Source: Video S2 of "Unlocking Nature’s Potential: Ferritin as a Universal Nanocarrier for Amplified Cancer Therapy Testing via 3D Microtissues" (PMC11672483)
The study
The authors load ferritin, a cage-shaped protein, with valproic acid alone or with doxorubicin, and test the products on flat cultures and 3D spheroids of three human cancer cell lines: MCF-7 (breast), C4-2 (prostate) and HT-29 (colon).

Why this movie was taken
It belongs to the set-up of the spheroid model, before the drug tests; one such movie was made per cell line. HT-29 cells were seeded in a custom microwell platform (20 microwells fixed in a well of a 96-well plate) and followed for 7 days by bright-field microscopy. There is no fluorescent marker and no drug is mentioned for this movie. The file is a sequence of about 5 distinct still images, each held for many frames, in a single panel; red text gives the day (Day 1 in the first frame, Day 7 in the last). The authors tried 30, 125, 250, 500 and 1000 cells per microwell; which was used here is not stated. No scale bar is visible in the two frames seen, and magnification is not stated.

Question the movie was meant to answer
How do the size, shape and compactness of an HT-29 cell aggregate compare between days of culture, if they differ at all?

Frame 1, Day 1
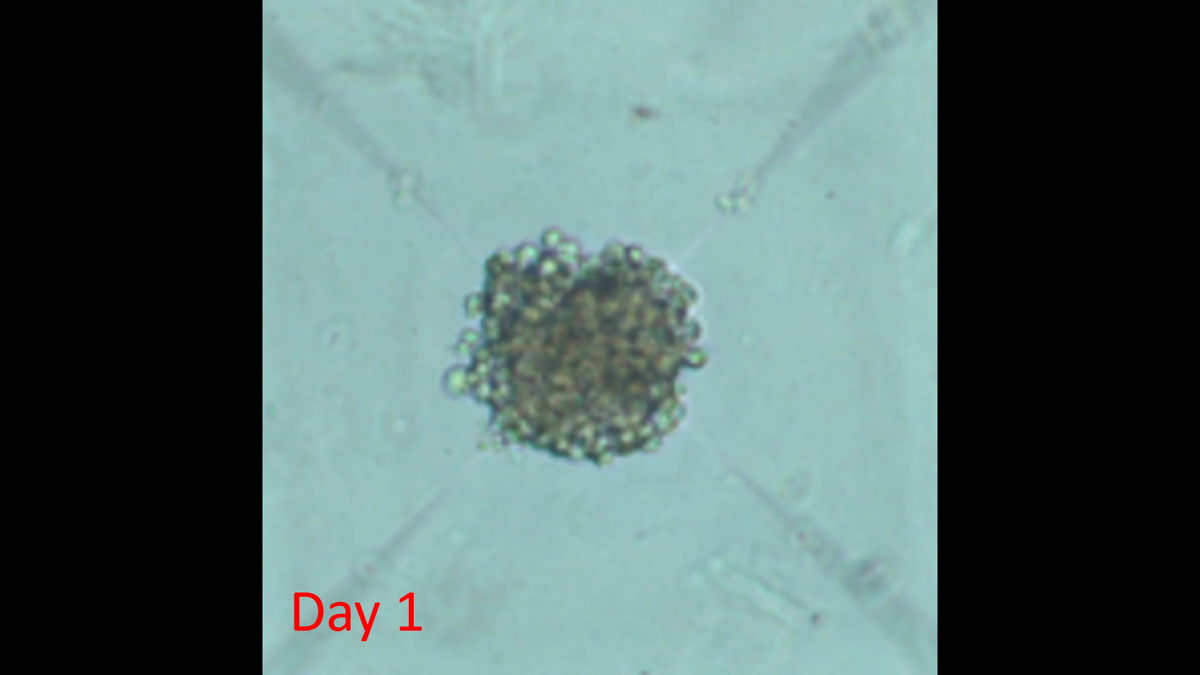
HT-29 cells, a human colon adenocarcinoma line, are gathering here into a single aggregate at the bottom of a microwell whose four converging edges suggest an inverted pyramid. Such a well lets gravity collect the cells at its lowest point, and if the walls resist attachment, the cells can hold only onto one another. In other epithelial spheroids, loose contacts come first. E-cadherin junctions then strengthen and cortical actomyosin pulls neighbours together, so the surface smooths and cell outlines blur, while division enlarges the mass. HT-29 cells retain E-cadherin and could follow this course. The later days will test whether this aggregate tightens, rounds up, grows or loosens, and so whether it can serve as a tumour model for the drug-loaded ferritin.

At Day 1 the cells have assembled but not fully compacted. The interior is already several cells thick, since it blocks and scatters much of the light, yet many rim cells remain separate, refractile spheres, with little of the flattening expected of a sealed outer layer. A notch sets off a lobe of looser cells from the denser main mass, probably a clump that has not fully merged. Only a few cells or fragments lie outside, so most of the visible cells have joined. Bright-field alone cannot show whether the dark centre is healthy.

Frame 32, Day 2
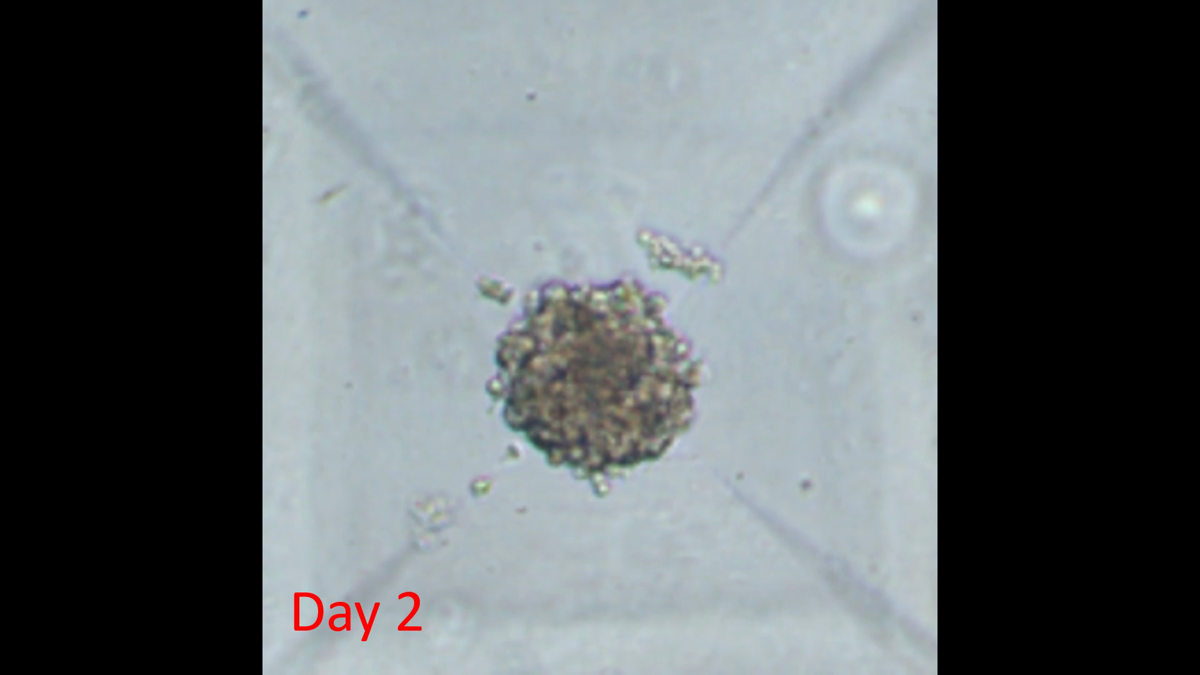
HT-29 cells in this Day 2 aggregate hold together in a tighter, rounder body than the Day 1 mass, but this is probably a neighbouring aggregate rather than the same one a day later. The fixed marks on its well do not match those of Day 1 in any quarter-turn orientation. Its outline is about a seventh narrower, no notch sets off a loose lobe, and fewer separate spheres project from the rim. The comparison therefore cannot show that a notch closed or that a body shrank. It suggests instead that aggregates in this culture can differ in how many cells they received and how far those cells have joined.

Compaction could still explain the rounder form, since cadherin contacts and cortical contraction close gaps between cells. In two mammary epithelial lines, aggregates were disc-like at 24 hours and spherical by 48 hours (PMC6361217). Magnification could also differ between the two images. A short chain of small, bright cells and a few smaller clumps lie outside, either never incorporated, shed or dislodged by handling. Compaction remains incomplete, because the surface is still knobbly with individual cells and small bulging clusters. That fits HT-29 in hanging drops, which needed about four days to become smooth and compact (PMC8042991).

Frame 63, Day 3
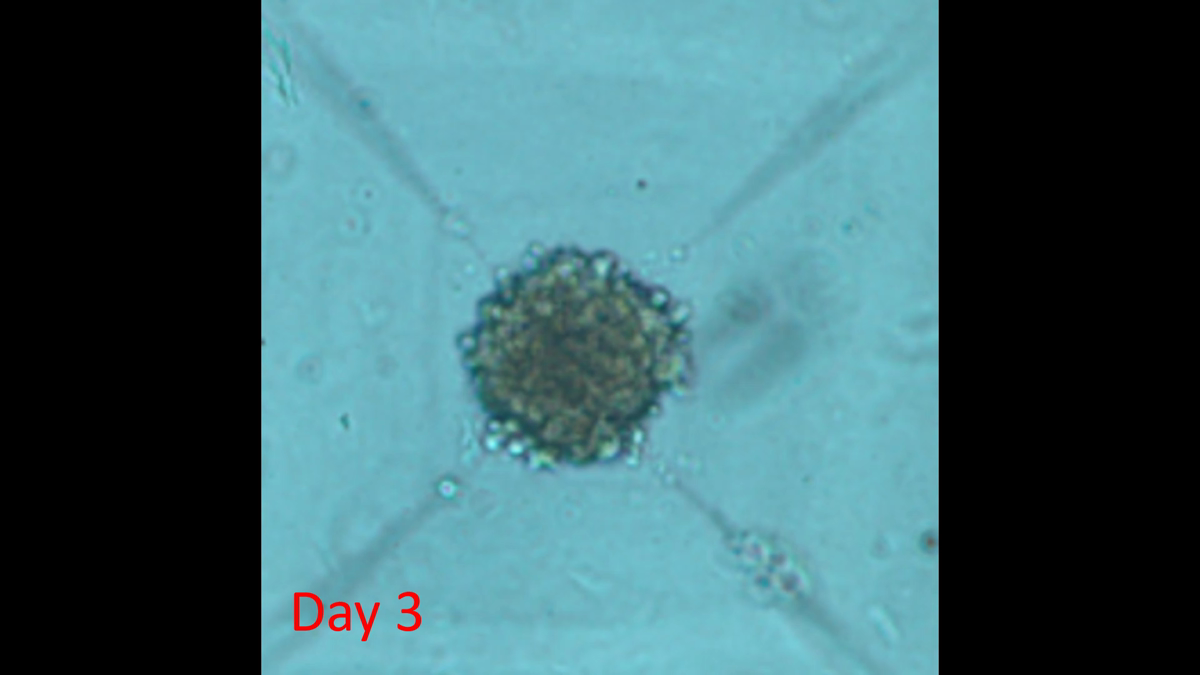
HT-29 cells are probably knitting together into a more even body by Day 3, but growth since Day 2 cannot be read from this view. The marks on this well match neither earlier image in any quarter-turn orientation, so this is probably another aggregate from the same culture. Its outline is about a tenth wider than the Day 2 body and close to the Day 1 width. That difference could reflect how many cells each well received as easily as division. Both this body and the Day 2 one are nearly circular, so rounding has not clearly advanced between them.

Within the body, the dark clefts between bulging clusters seen on Day 2 are less evident and the interior is more even, as expected if cadherin junctions are closing gaps. Focus and illumination could add to that evenness. The centre blocks about the same share of light as on Days 1 and 2, so there is no sign yet of a thicker or denser core. Bright, round cells still stud parts of the rim, either poorly attached, dividing or dying, and one such cell sits alone on a well edge just outside. A clump of cells rests farther out on another edge, never having reached the aggregate or having left it.

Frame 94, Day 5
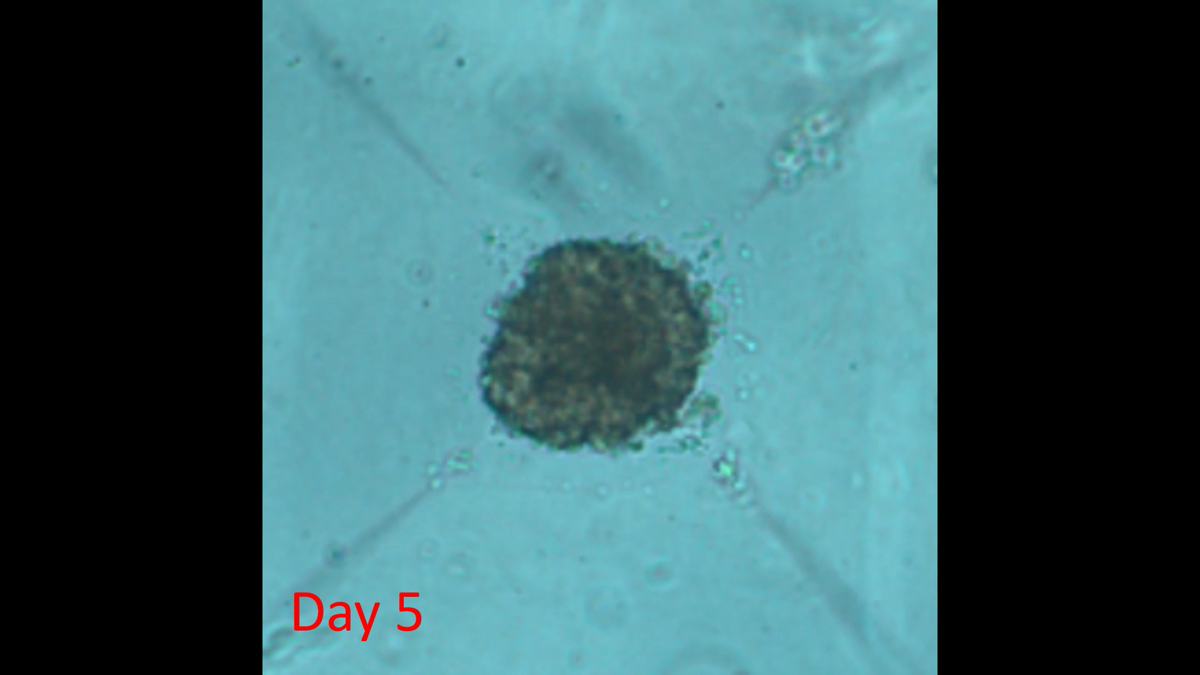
The HT-29 cells have probably consolidated into a denser or thicker spheroid while some cells that never integrated were lost. This is the same aggregate as on Day 3, imaged a quarter-turn round, because the marks on the well and the clump stranded on its edge match. The bright, round cells that studded the Day 3 rim are nearly gone and individual outlines inside are harder to pick out. The centre now passes about 43% of the surrounding light, against about 52% on Day 3, as expected of tighter packing or more depth. Tightening cadherin junctions could produce this, but bright-field cannot separate it from a dying core.

The span is unchanged to within about 3% once the two images are brought to one scale. Unchecked daily doubling would have widened a sphere by more than half over two days, so slower division, packing, vertical thickening or cell loss must offset growth. Grainy debris lies just where loose rim cells sat on Day 3, and the single round cell on the well edge has become a ragged cluster. Both suggest that poorly attached cells died and broke up, though the lone cell could have divided or gathered fragments. The margin has lost its bright beads but the body is slightly less round, about 1.14 times as long as wide against 1.06 before, with one flattened, slightly notched side.

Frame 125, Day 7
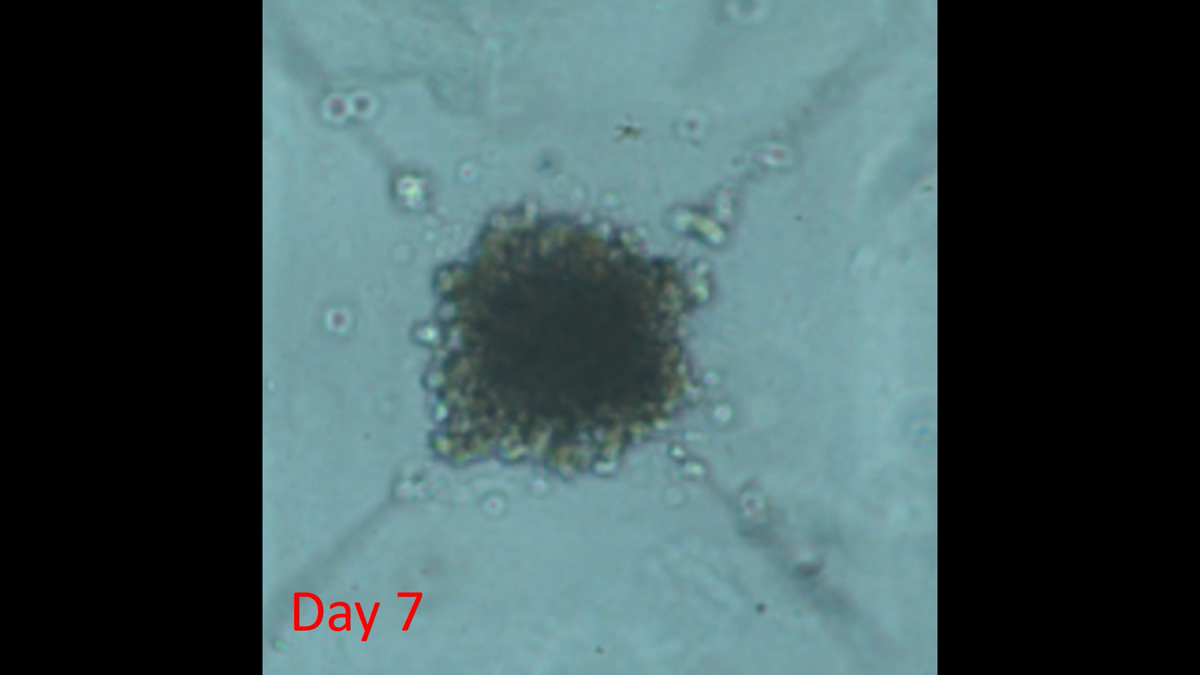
The HT-29 aggregate first seen on Day 1 has grown over six days around a thicker or denser centre, while its outer cells still hold together loosely. The scratches and specks on this well match Day 1 and not Day 5, so this is not the smooth body of Day 5 coming apart. After bringing the images to one scale, its span is 22 to 30% wider than on Day 1, depending on how much of the loose rim is counted. A sphere would then hold roughly twice the volume. That is far below daily doubling over six days, so division is slow, offset by death or packing, or hidden by thickening of an initially flat mound.

The Day 1 notch and its loose lobe are no longer distinct, probably because the lobe merged or was overgrown. A very dark centre, passing about 37% of the surrounding light against 54% on Day 1, now occupies somewhat over a third of the outlined area. Larger HT-29 spheroids become hypoxic beyond about 200 micrometres and show core death beyond about 500 (PMC5352092); bright-field without a scale cannot place this one. Bulging clusters and bright, round cells ring the centre, as continued division at the surface, weak adhesion or dying cells could each produce. Clumps sit where a few cells lay on two well edges on Day 1 and look larger, so stranded cells probably divided or gathered others. The separate round cells scattered around the aggregate may have been shed or moved by handling.

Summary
HT-29 cells gathered in a tapered microwell build a cohesive mass by holding onto one another. In other epithelial spheroids, E-cadherin junctions and actin tighten such contacts before growth takes over (PMC6361217); neither is labelled here. The five stills do not follow one aggregate. Fixed marks show that Days 1 and 7 are one well and Days 3 and 5 another, turned by a quarter; Day 2 matches neither and is probably a third.

In the first well, a notched, many-layered aggregate on Day 1 became by Day 7 a wider mass with a very dark centre, no distinct notch and a rim still made of bulging clusters and loose round cells. In the second, the body kept its width from Day 3 to Day 5 while it darkened, lost most bright rim cells and gained debris around it, suggesting that cells packed together while poorly attached ones were lost. The Day 2 aggregate was smaller, round and knobbly.

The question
The movie answers this partly, through two same-well comparisons. From Day 1 to Day 7, span rose by 22 to 30% after matching image scale, or roughly twofold in volume if both bodies are spherical. The notch disappeared, but the outline stayed irregular and the rim loose. From Day 3 to Day 5, span changed by no more than about 3%; the body became slightly elongated and its margin lost loose cells. Apparent compactness rose in both: the centre passed 54% of surrounding light on Day 1 and 37% on Day 7, and 52% on Day 3 and 43% on Day 5. Darkness may reflect thickness rather than packing. Differences between wells, such as the smaller Day 2 body or the smooth Day 5 and loose Day 7 rims, are not changes over time. There is no scale bar, and one or two wells per day cannot give a growth rate for the culture.

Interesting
1. Net growth looks small. Doubling of volume in six days is about one cell cycle's worth, whereas HT-29 cells seeded at 100 per hanging drop averaged about 1,000 after six to seven days (PMC5352092). Compaction, death, slow division or a flat mound growing thicker could explain it. Small growth in outline: fairly sure, in one well; cause: unsure. Test with calibrated 3D imaging, cell counts, and EdU and cleaved caspase-3 staining.

2. HT-29 aggregates stay rough while C4-2 aggregates in the same study's companion movie already have a smooth, nearly continuous outline on Day 1. Slow sealing agrees with the four days HT-29 needed to become compact in hanging drops, and with the loose, disintegrating spheres they formed in non-adhesive plates (PMC8042991). The contrast is clear in these few wells; weaker or slower adhesion is a guess. Test with E-cadherin and actin imaging, and with blocking antibody or calcium chelation.

3. Debris on Day 5 lies where loose cells sat on Day 3 in the same well, and a lone round cell has become a ragged cluster in place, while a clump farther out stayed put. Local death of poorly attached cells therefore looks more likely than handling alone; moderate confidence. Yet the Day 1 edge clumps look larger by Day 7, so stranded cells may sometimes survive. Test with hourly imaging of an indexed well and a viability dye, then replate loose cells.

4. The dark centre with a looser rim on Day 7 suggests zones, with a core that is hypoxic, dying or merely thick. The pattern is clear, its meaning is not. Test sections for pimonidazole, Ki-67 and cell death.

